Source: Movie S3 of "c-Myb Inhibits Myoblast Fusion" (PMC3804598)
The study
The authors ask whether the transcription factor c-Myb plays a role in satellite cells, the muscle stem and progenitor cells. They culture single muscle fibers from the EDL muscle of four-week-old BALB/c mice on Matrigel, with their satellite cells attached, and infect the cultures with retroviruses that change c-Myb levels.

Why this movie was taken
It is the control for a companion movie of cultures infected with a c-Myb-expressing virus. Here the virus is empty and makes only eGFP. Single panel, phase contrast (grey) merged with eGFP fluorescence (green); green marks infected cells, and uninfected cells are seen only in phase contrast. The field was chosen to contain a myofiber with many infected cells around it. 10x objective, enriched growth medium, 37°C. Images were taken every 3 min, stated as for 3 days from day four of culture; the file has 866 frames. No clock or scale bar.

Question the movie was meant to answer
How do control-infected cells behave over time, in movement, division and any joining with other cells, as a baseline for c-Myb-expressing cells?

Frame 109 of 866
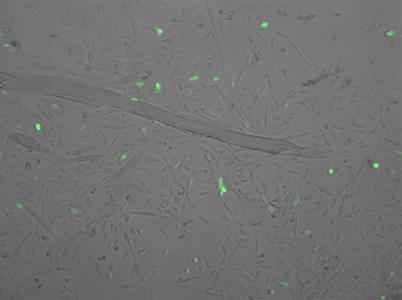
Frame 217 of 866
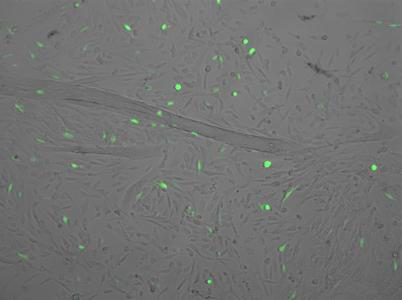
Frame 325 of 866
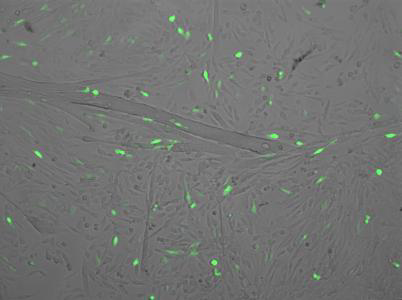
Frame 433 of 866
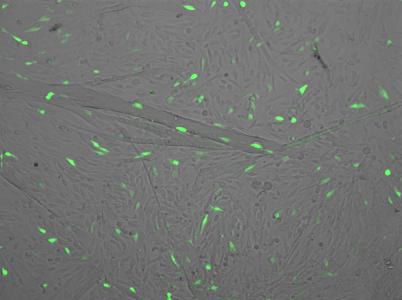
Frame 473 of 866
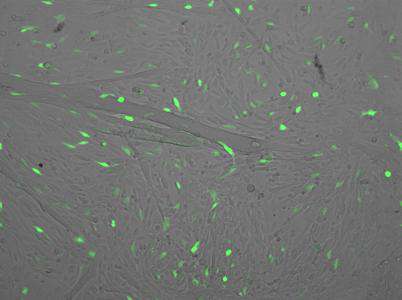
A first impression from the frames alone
A thick multinucleate-looking profile travels bodily along the fiber. Seen: a thick dark profile enters at the left edge by about 75-109. Its blunt trailing end then shifts tipward through 149, 173, 223, 321 and later images until it lies beneath the distal fiber. Inference: the whole structure moves a large part of the visible fiber length, either as a motile myotube or small fiber, or as one reeled in by a contracting far end or carried by neighbouring cells. Myotubes are usually treated as rather static, so transport on this scale merits measurement.

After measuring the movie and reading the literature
One muscle tube moves a body length
In one mouse muscle-fiber culture, one unlabelled myotube-like body moved about 0.3 mm over roughly 11 hours, its rear pulling in and its front edge going forward, while the cells around it moved the same way only weakly.

What could not be tested comes first. The movie has no nuclear or membrane label, so that the body is one multinucleate myotube, and that it moves by its own force, are inferences. My automatic matching also failed to confirm the advance of its front.

The first reader saw a thick profile enter at the left and move toward the fiber tip. This is real. A dark, blunt-ended body clears the left edge near file frame 97 and can be followed as one object to about frame 313. The kymograph shows one unbroken oblique track, which answers the refutation test. Tracking takes the rear from x=30 to x=89 between frames 125 and 245; the same tracker on 132 background points gives a median of 4 px, with 2 beyond 45 px. The field does not drift.

By eye the front edge advances about 80 px between frames 113 and 241, and the rear about as much; length falls from 86 to 65 px, then recovers to about 80. On an inferred scale and clock this is about 0.3 mm in about 11 hours. Against this, texture windows near the front moved a median of only about 2 px per 12 frames, against 6 at the rear. The front is see-through, so the windows may have followed cells beneath, or the body may partly have recoiled.

Carriage: flanking texture moves a median 0-3 px per 12 frames, mostly 0-1. Its mean is rightward in all 11 intervals, and green neighbours share the bias at +2.9. A weak common flow exists, but is less than half the body's speed.

I favour crawling of a young myotube (about 55%), with recoil as main rival (25%). From frame 313 to 473 a flat spindle lies near the fiber, short of its tip; its identity is only probable.

Counts are small: 1 clear case of 3 profiles followed in S3, one more being a partial repeat, and 0 of 2 other movies. S1 myotubes reshape in place; an S2 profile barely shifts.

The paper tracks infected myoblasts and says new myotubes tend to fuse with the parent fiber, but does not report myotubes moving. Nascent myotube migration is known in the fly testis. My ten searches of open papers found no measured whole-myotube crawling in mouse culture; older or closed literature may hold it. This is a modest single case.

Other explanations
1. Recoil or reeling in after the far left end detached. For: blunt dark rear on entry, fastest at first, shortening from 86 to 65 px over frames 113-157, and front windows that move less than the rear. Against as the whole story: by eye the front edge goes on and the body lengthens again. About 25%, and it probably contributes to the first phase in any case.
2. Carried by neighbouring cells. For: a weak same-direction bias in flank texture and green neighbours. Against: it is less than half the body speed. About 10%.
3. Fragment of an old myofiber dragged along. For: dark, thick, blunt rear at frames 97-133. Against: it flattens, broadens and forms a tail. About 6%.
4. Successive different profiles, drift or a splice. Against: continuous kymograph, stationary field. About 4% for frames 85-313; not excluded after 313.
Separate question of identity: a tight chain of aligned single cells cannot be excluded without labels.

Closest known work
Nearest opened: PMC5769643: multinucleate nascent myotubes migrate collectively onto and along the Drosophila testis. Same: a syncytial muscle cell changes place. Differs: fly, smooth-like muscle, collective, in vivo. What is left as new: one apparent case of a single myotube-like body in mouse fiber culture.
PMC11417883 (opened): myotube guidance review; leading edges navigate, and vertebrate mechanisms are said to be largely unknown. Differs: elongation toward tendons, mainly fly embryo.
PMC7854756 (opened): live imaging of mouse primary cultures, with myotube-to-myotube fusion. In the passages read no whole-myotube movement is measured; its movies were not seen.
PMC8173222 (opened): chick culture review; migration listed for myoblasts, none for myotubes in the passages read.
PMC2543113 (abstract only): zebrafish muscle precursor elongation.
PMC10912675 (abstract only): tracking of single mouse muscle cells up to fusion.

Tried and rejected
Drift from the static right-hand green cell failed (no pixels over threshold); flow and kymograph were used instead. Automatic matching of the front gave a median of about 2 px per 12 frames with jumps from -14 to +14; it does not support the by-eye front and is reported as such. The local-texture kymograph gave no automatic front edge. Green signal in the body had median 0 at most times and was later contaminated by overlying cells, so fusion could not be dated. A dark clump near the fiber after frame 625 could not be tied to this body.

